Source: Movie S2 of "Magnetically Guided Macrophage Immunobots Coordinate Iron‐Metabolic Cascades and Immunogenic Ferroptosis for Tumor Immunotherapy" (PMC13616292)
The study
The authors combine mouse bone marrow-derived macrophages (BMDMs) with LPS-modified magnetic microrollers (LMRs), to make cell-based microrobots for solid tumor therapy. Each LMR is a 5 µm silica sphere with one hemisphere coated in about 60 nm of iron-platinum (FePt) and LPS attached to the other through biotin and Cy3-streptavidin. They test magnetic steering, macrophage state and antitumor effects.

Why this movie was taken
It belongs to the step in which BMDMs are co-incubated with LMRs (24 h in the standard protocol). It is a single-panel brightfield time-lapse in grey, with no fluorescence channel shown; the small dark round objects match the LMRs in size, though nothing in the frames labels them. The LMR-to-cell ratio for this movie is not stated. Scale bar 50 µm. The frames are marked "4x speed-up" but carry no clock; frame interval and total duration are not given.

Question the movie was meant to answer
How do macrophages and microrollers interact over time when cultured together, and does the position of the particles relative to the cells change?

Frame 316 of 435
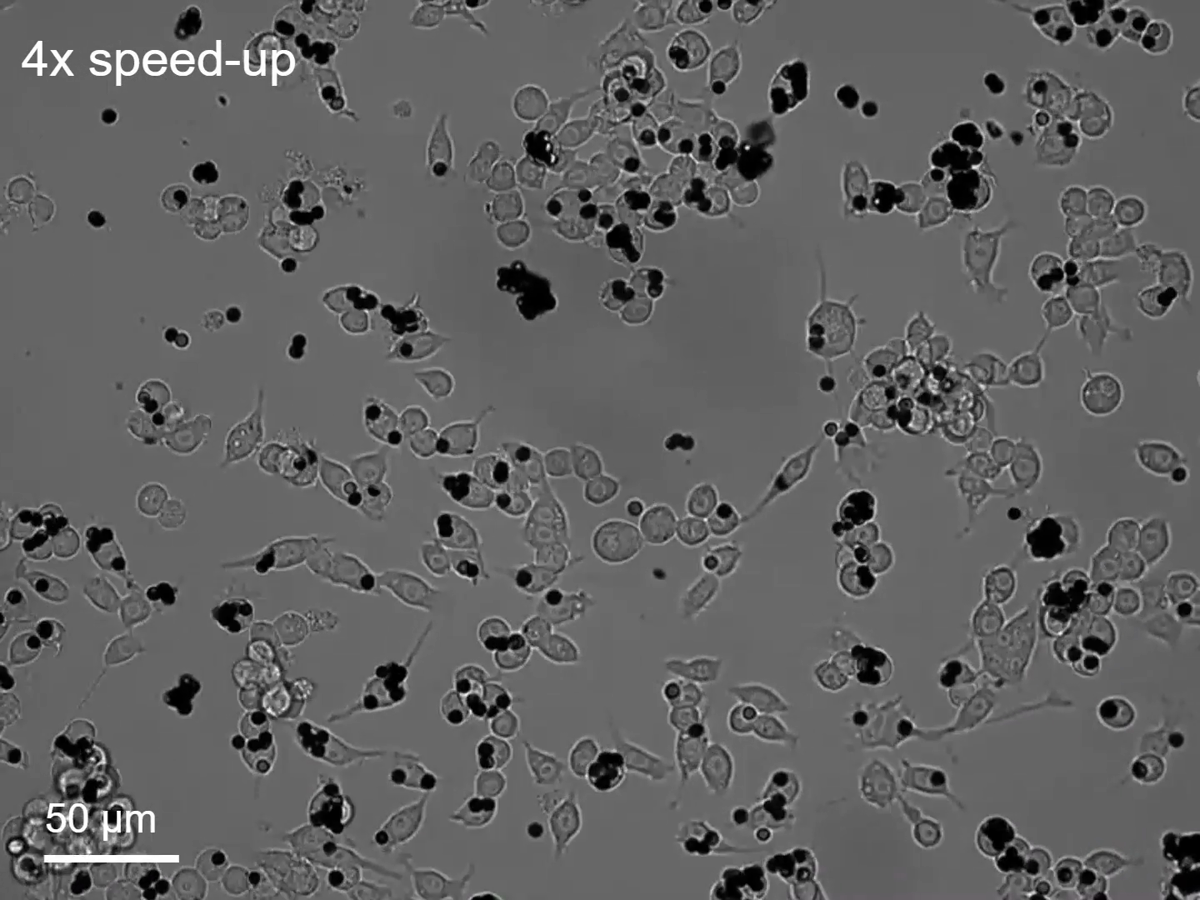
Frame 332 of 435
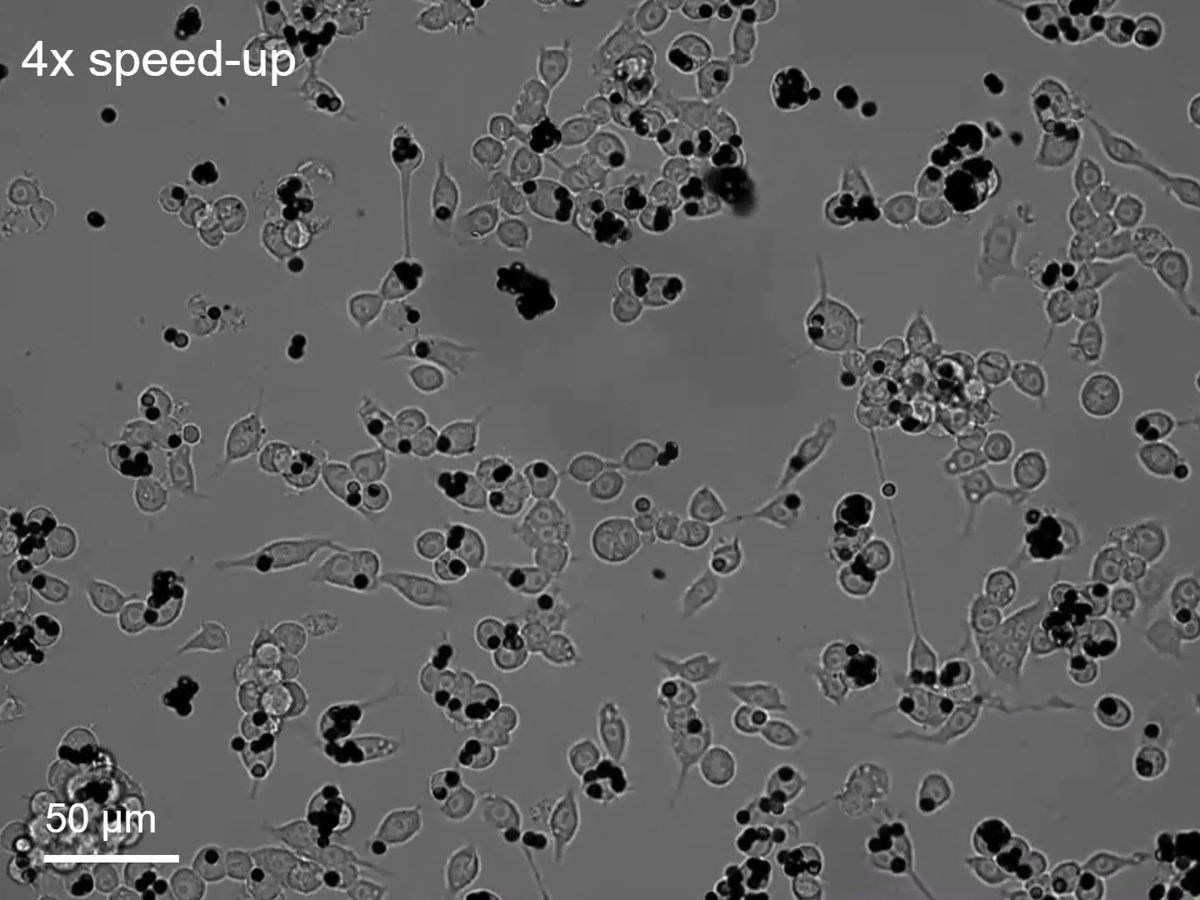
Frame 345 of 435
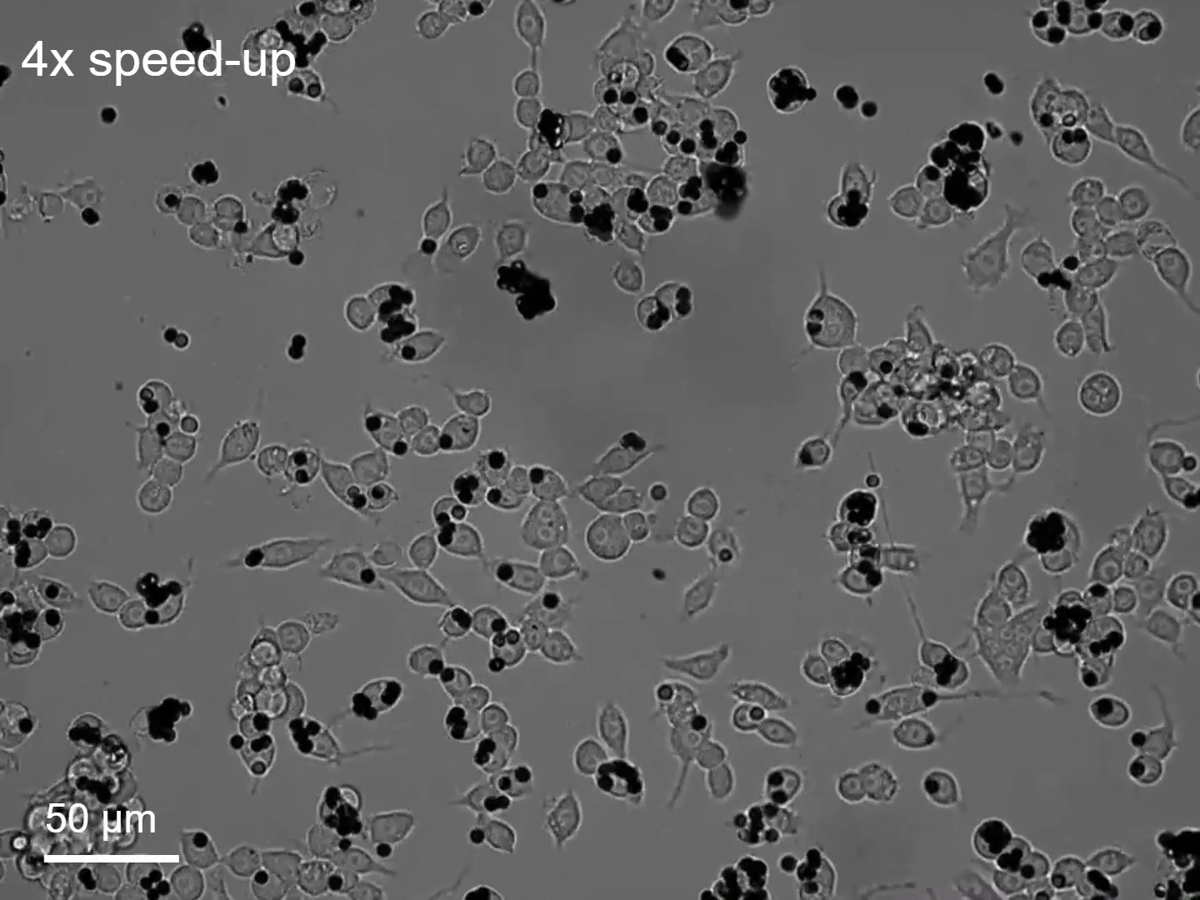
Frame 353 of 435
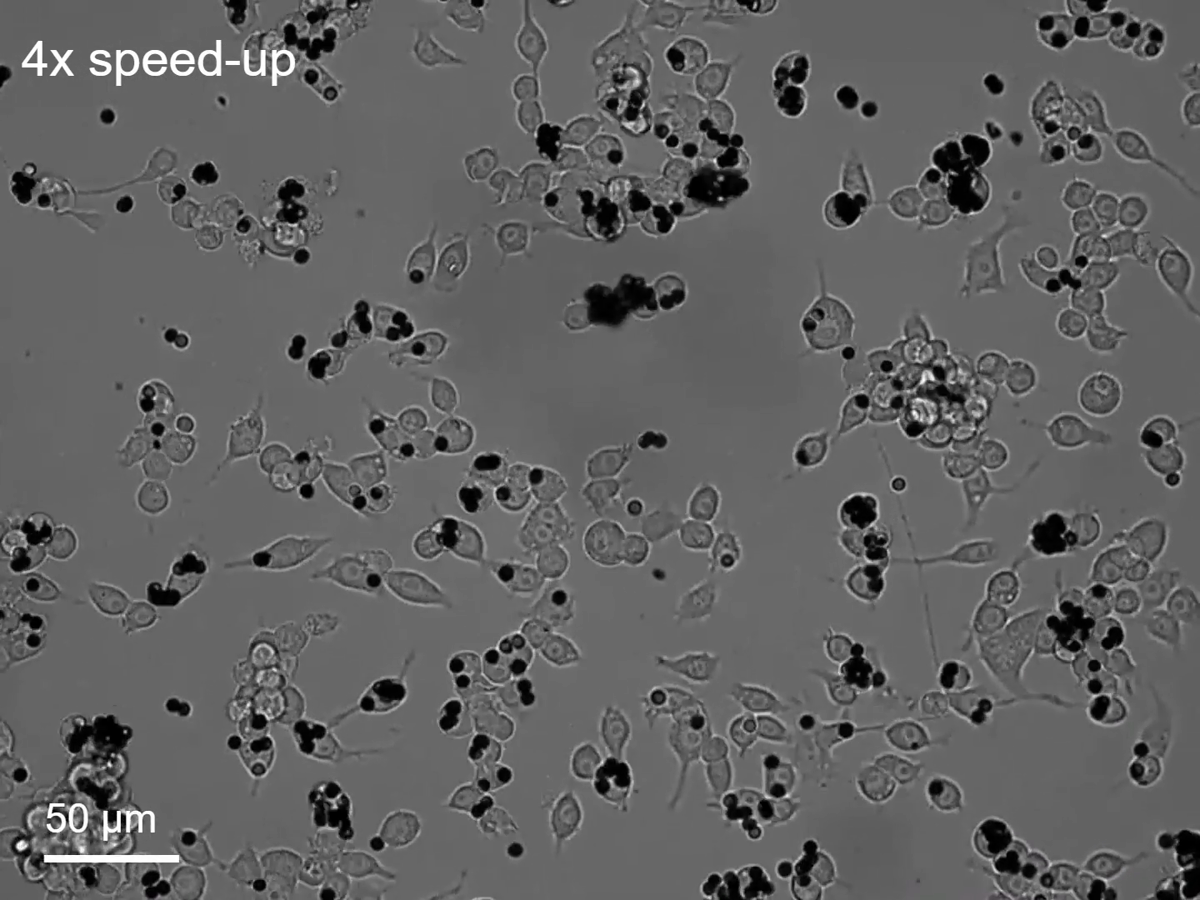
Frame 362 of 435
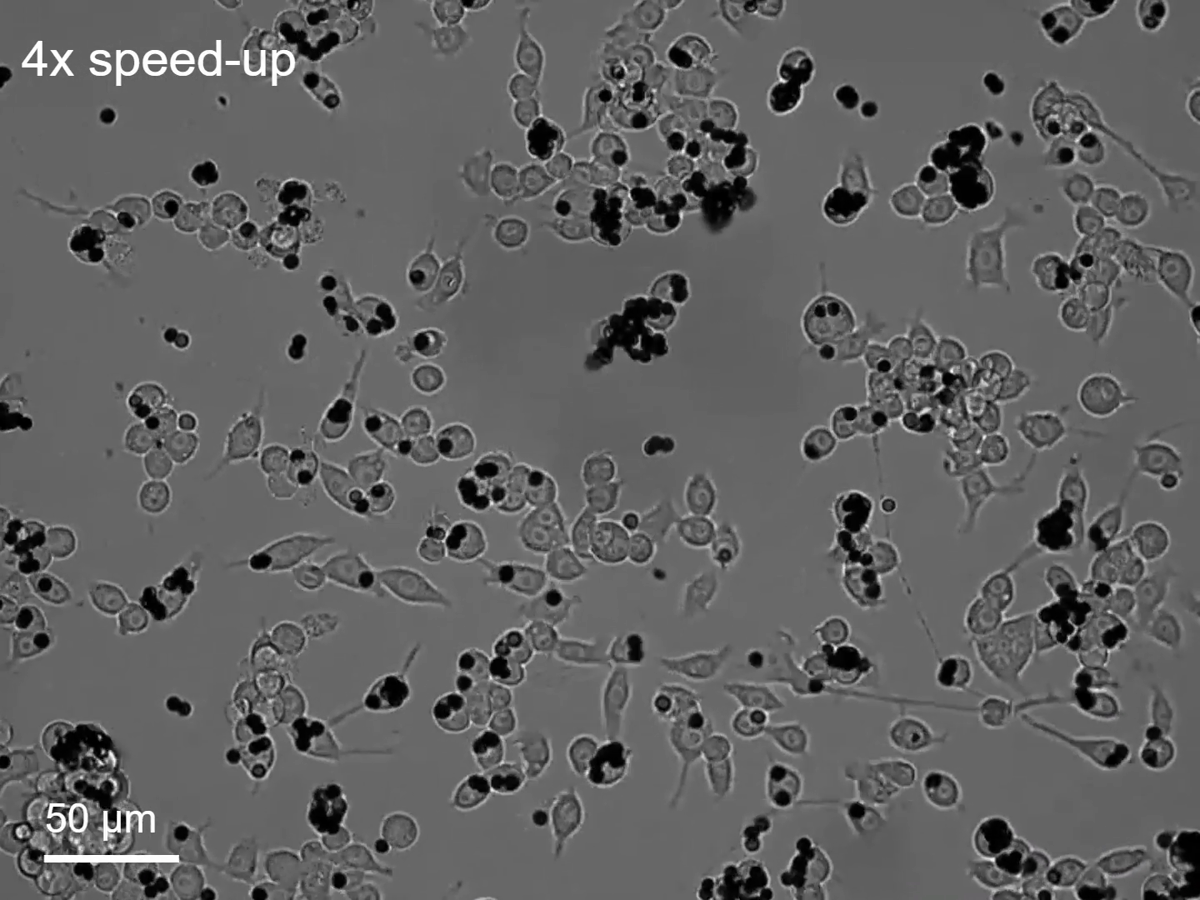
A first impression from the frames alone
A particle-free cell may act as scout: it bridges pair and aggregate just before the aggregate jumps. Frames: a particle-free cell is included with the loaded pair at about 320-332, a thin cell extends from the pair at 339, a particle-free cell sits between pair and aggregate at 345-349, and by 353 the aggregate, static until then, has jumped about 35 µm onto the pair with a small cell at its far side. Inference: a companion of the pair may have reached the aggregate while still linked, so contraction delivered it. Magnetic snap-in is the main rival once the clump is loosened. The gap between contact and sudden motion fits force build-up and adhesion failure.

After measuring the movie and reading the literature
Tethered macrophage reaches particle clump; clump jumps
In one event, a particle-free macrophage still tied by a thin strand to a particle-loaded neighbour came within a few micrometres of a large clump of magnetic beads, and at the next recorded time point the clump had turned and jumped about 33 µm past that cell onto the neighbour; what moved it is untested, and the scout simply hauling it in fits poorly.

Macrophages here share the dish with 5 µm magnetic beads, some swallowed and some stuck in clumps. Did an unloaded cell fetch a large clump for two loaded neighbours? This is one event in one movie, and its cause is untested: beads without magnetism, blocked motility and faster imaging would be needed.

What is seen. The two loaded cells have a particle-free companion at frames 329-332. It spreads, re-emerges at 339, stays joined to them at 341-344, wanders up and back, and at 351 lies between clump and pair with an unbroken strand to the left loaded cell. Its identity is likely, not certain: it is overlapped at 338 and touches other unloaded cells at 345-347. Contact with the clump is not resolved. Frame 352 is a shifted copy of 351, so the jump occupies one interval of unknown length. The clump moved 33 µm and turned about 110°, landing on the left loaded cell while the field stayed put.

Two parts of the first reading fail. The clump was not static before: it rocked at 171-175 and slipped about 5 µm at 294-296, with a cell at its edge both times. And the scout did not carry it home: the clump went past the scout, which stayed on the far side and soon separated. No delay between scout arrival and motion is seen.

My preferred account is release, then capture. Still beads move more often with a cell beside them (70 of 1,056 steps against 16 of 1,301), and 3 of 3 displacements of this clump had a cell at or near its edge. Once loose, it could be drawn by the beads in the loaded pair: a rough dipole estimate gives 0.2-8 pN at 35 µm.

Several results speak against this. A cell sat at the clump's edge from 339 without freeing it. Three bead steps had no visible contact. The slip at 294-296 was not toward the pair, and a three-bead clump stepped away from the big aggregate. The clump's weight, about 16 pN, exceeds the estimated pull at the starting distance. A strong rival is that the scout crawled under the clump and passed it backwards.

The text describes Movie S2 only as engulfment after contact; Fig. 2H could not be opened. Macrophages are known to prise targets off surfaces with a lamellipodium. The two-cell arrangement was not found in my searches and rests on this single event.

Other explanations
1. The scout's tether contracts and delivers the clump (first reader), about 15%. For: the tether is real (1 of 1) and points at the landing place. Against: the clump passes the scout, which is not carried to the pair, and the edge that faced the scout does not lead. The claimed delay between scout contact and motion is not seen.
2. The scout crawls under the clump and passes it rearward over its body onto the tether, about 25%. For: order of scout, clump and pair at 353, blurred clump edge, strand from scout to clump at 356-357. Against: needs 33 µm and a large turn in one interval of unknown length.
3. A loaded cell or another cell drags it unseen between time points, about 12%. For: a loaded cell elsewhere reaches a bead with a long process (192-198). Against: the pair is rounded at 351 with no process of its own seen reaching the clump.
4. Fluid disturbance, drift or splice, about 8%. For: 3 bead steps with no visible contact. Against: field and neighbours do not shift at 353.

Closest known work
Nearest opened: PMC3791455: macrophages free surface-bound E. coli by filopodial hold, then a lamellipodium pushed underneath; filopodial pull alone did not dislodge them, and it cites earlier work on filopodia pulling targets. Same: a macrophage front breaks a target's adhesion. Differs: single bacterium, one cell, taken by that cell, no magnetism. Left as new: a large magnetic clump that ends on a second, loaded cell tethered to the first, n = 1.
PMC6787037 (opened at passages): BMDMs make nanotube-like protrusions and pass organelles. Same: thin links from BMDMs. Differs: no large particle hauled.
PMC13616292 (source, opened at passages): remanence-driven aggregation noted, event not described.
PMC3794771 (abstract only): remanent silica microspheres, no cells.
PMC4921872 (abstract only): macrophage microrobots with nanoparticles and an external field.

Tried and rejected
Drift or splice: rejected. Simple tow by the nearest edge: not favoured by the rotation fit. Search for jumps without cells: found 3 steps with no visible contact among 6 viewed, which weakens contact as the only trigger. Magnetism as a general rule: the 294-296 slip was not toward the pair and the 306-308 step was away from the aggregate. Frame interval: could not be derived. A first census run returned no output and was replaced by; the aggregate's own step at 351 was mis-linked in that census (215 px) and is measured from checks instead.

